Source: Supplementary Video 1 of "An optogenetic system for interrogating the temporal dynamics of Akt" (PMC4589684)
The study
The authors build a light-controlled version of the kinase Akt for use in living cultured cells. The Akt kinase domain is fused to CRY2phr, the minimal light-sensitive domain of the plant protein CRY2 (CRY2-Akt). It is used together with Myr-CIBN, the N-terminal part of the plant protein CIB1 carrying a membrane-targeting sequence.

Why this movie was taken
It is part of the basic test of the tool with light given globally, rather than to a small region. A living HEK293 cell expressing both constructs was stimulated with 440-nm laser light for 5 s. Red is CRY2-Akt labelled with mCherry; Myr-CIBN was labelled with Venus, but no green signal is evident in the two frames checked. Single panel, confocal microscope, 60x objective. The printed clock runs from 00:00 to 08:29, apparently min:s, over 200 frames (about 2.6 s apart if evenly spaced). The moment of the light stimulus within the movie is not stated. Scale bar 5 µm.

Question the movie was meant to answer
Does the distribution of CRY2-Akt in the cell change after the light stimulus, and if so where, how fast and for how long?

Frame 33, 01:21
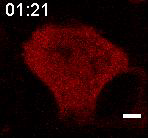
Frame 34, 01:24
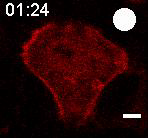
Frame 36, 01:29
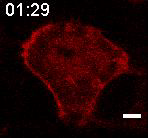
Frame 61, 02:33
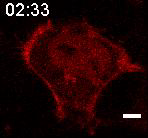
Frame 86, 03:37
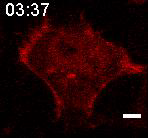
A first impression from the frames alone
A nuclear pool of CRY2-Akt stays in place while the cytoplasm empties, reversing the nucleus-to-cytoplasm contrast. Seen: before the pulse the nucleus is dimmer than the flank cytoplasm. From frame 34 the cytoplasm loses most of its mCherry signal, while the nucleus barely changes and becomes the brighter compartment. The contrast crosses back only after about frame 177. Known: plasma-membrane CIBN can capture only CRY2 that reaches it. Inference: nuclear CRY2-Akt exchanges with the cytosol over many minutes or longer. The tool would then leave an uncontrolled pool of kinase, and global light would briefly raise the nuclear-to-cytoplasmic ratio without any import. This matters for anyone using nuclear Akt substrates such as FoxO as readouts.

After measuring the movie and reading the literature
Nuclear light-controlled Akt stays put when cytoplasm empties
In the one cell filmed, a blue flash pulled a light-controlled kinase out of the cytoplasm within seconds, but the share inside the nucleus changed little for minutes, so the nucleus briefly looked brighter than the cytoplasm without a measurable rise in its own signal.

What is missing comes first. There is one cell, with no nuclear marker, z-stack, bleaching control or FRAP. The slow-exchange mechanism is therefore inferred.

The observation itself is real: 1 of 1 cell, in both of its 2 light pulses. Before light, CRY2-Akt in the nucleus is at about two thirds of its level in the flank cytoplasm (0.68). In the first lit frame the flank halves, and within half a minute it is near 30%, while the nuclear mean goes 76.2, 76.3, 74.6. The ratio peaks at 2.25. The region that keeps its signal is the one that was dim beforehand (overlap 0.92), with 94% retained inside and 41% around it. Contrast crosses back near frame 155 at the flank, and had not quite done so in the lower cytoplasm by the end.

Membrane over the nucleus would also veil the nucleolus, yet the nucleolus stands out more afterwards. Its floor does fall, however, so out-of-focus light matters and partial compensation cannot be excluded.

Video 2 is the best control, though it is the same cell. Light in a box at the left empties the cytoplasm there at once; cytoplasm on the far side falls 98 to 72 over roughly half a minute, and the nuclear centre stays at 75. Distance alone therefore does not explain the retention, which points to the nuclear envelope. Two readings are untidy: a nuclear box beside the lit region rose briefly from 69 to 79, and the right nuclear box slipped from 70 to 65-68.

The rate is only bounded. Fits to the mean give exit times of 23-28 minutes without bleaching and longer with it, but one sub-box gives 16-20 minutes and another an impossible negative rate. 'About 10 minutes or longer' is as far as I go. A fusion of about 120 kDa, my estimate, would be expected to cross pores slowly.

So the reader's core inference is favoured at about 85% for this cell. The practical warning is not shown: FoxO1 was imaged in another colour, and nobody tested whether nuclear CRY2-Akt is active. What does follow is that the fusion is not purely 'cytosolic', and the paper's models have no nuclear pool.

Fig. 1b already prints the lit frame with the nucleus left behind, but its kymograph and graph follow membrane and cytoplasm only. The principle, that the nucleus lags the cytosol after optical sequestration, is published and used to measure transport rates (PMC8313864). This is an ordinary new case of a known kind.

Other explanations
(1) Membrane above/below the nucleus, or other out-of-focus light, replaces signal lost from the centre. Against: region matches the pre-light nucleus; nucleolus stays dark and its contrast rises from 41-44 to 47-49. For: nucleolar floor fell 6-8 units while the nucleoplasm did not, so some compensation is possible. About 8% as main cause. A z-stack would decide; none exists. 
(2) Fast exchange, but light-induced CRY2 oligomers or binding retain protein in the nucleus. No puncta seen. In Video 2 only the box was deliberately lit and most of the nucleus held, but stray light was not measured. About 6% as main cause; a contribution is open. 
(3) Active import. Mean nuclear signal does not rise in Video 1. The transient 69 to 79 rise beside the box in Video 2 is the one reading in its favour; it is one small box, absent from the centre and top, and cell motion was not excluded. About 1%. 
(4) Bleaching, focus or display scaling. Cannot drop cytoplasm 70% and nucleus 2% together; may explain much of the later 12-14% nuclear loss. 
(5) Myr-CIBN on inner membranes holds the central signal. Venus image of this cell shows spots but no filled nucleus; the red spots below the nucleus fit that explanation, the nuclear area does not.

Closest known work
Nearest opened: PMC8313864 (passages). LOVTRAP sequesters and releases proteins at mitochondria; nuclear fluorescence changes much more slowly than cytoplasmic, and the lag is used to measure import and export rates. Same principle. Differs: mitochondria, different photoreceptor, mCherry/YAP1/TAZ. Left as new: only that this particular fusion, CRY2phr-mCherry-Akt kinase domain, behaves so in one HEK293 cell. 
PMC9437005 (passages): passive pore transport slows with protein mass, no sharp cutoff; simulation, no optogenetics. 
PMC10393062, PMC9062429 (CRY2-PKC), PMC5309899 (CRY2 RhoA GEF), PMC5601944 (CRY2 interactions): opened by keyword passages; no stranded nuclear pool reported in those passages. Their figures were not viewed, so it may be visible there. 
PMC3059133, which I believed to be the original CRY2-CIB paper, was not available.

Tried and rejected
A precise exchange time: rejected; bleaching and exit trade off, sub-boxes disagree and one fit is negative. The earlier bound of 15 min: withdrawn, now about 10 min. Overlying membrane as main source: disfavoured by nucleolar contrast and region match, not excluded. Slow diffusion to a distant membrane: disfavoured by Video 2. C2C12 still as a repeat: dropped, unmeasured. Contamination of FoxO readouts: not supported, since FoxO1 carried mCherry and CRY2-Akt Venus there; the activity of nuclear CRY2-Akt was not tested. Using Video 2 to infer re-equilibration: dropped, since the order and gap of the two movies are not stated.

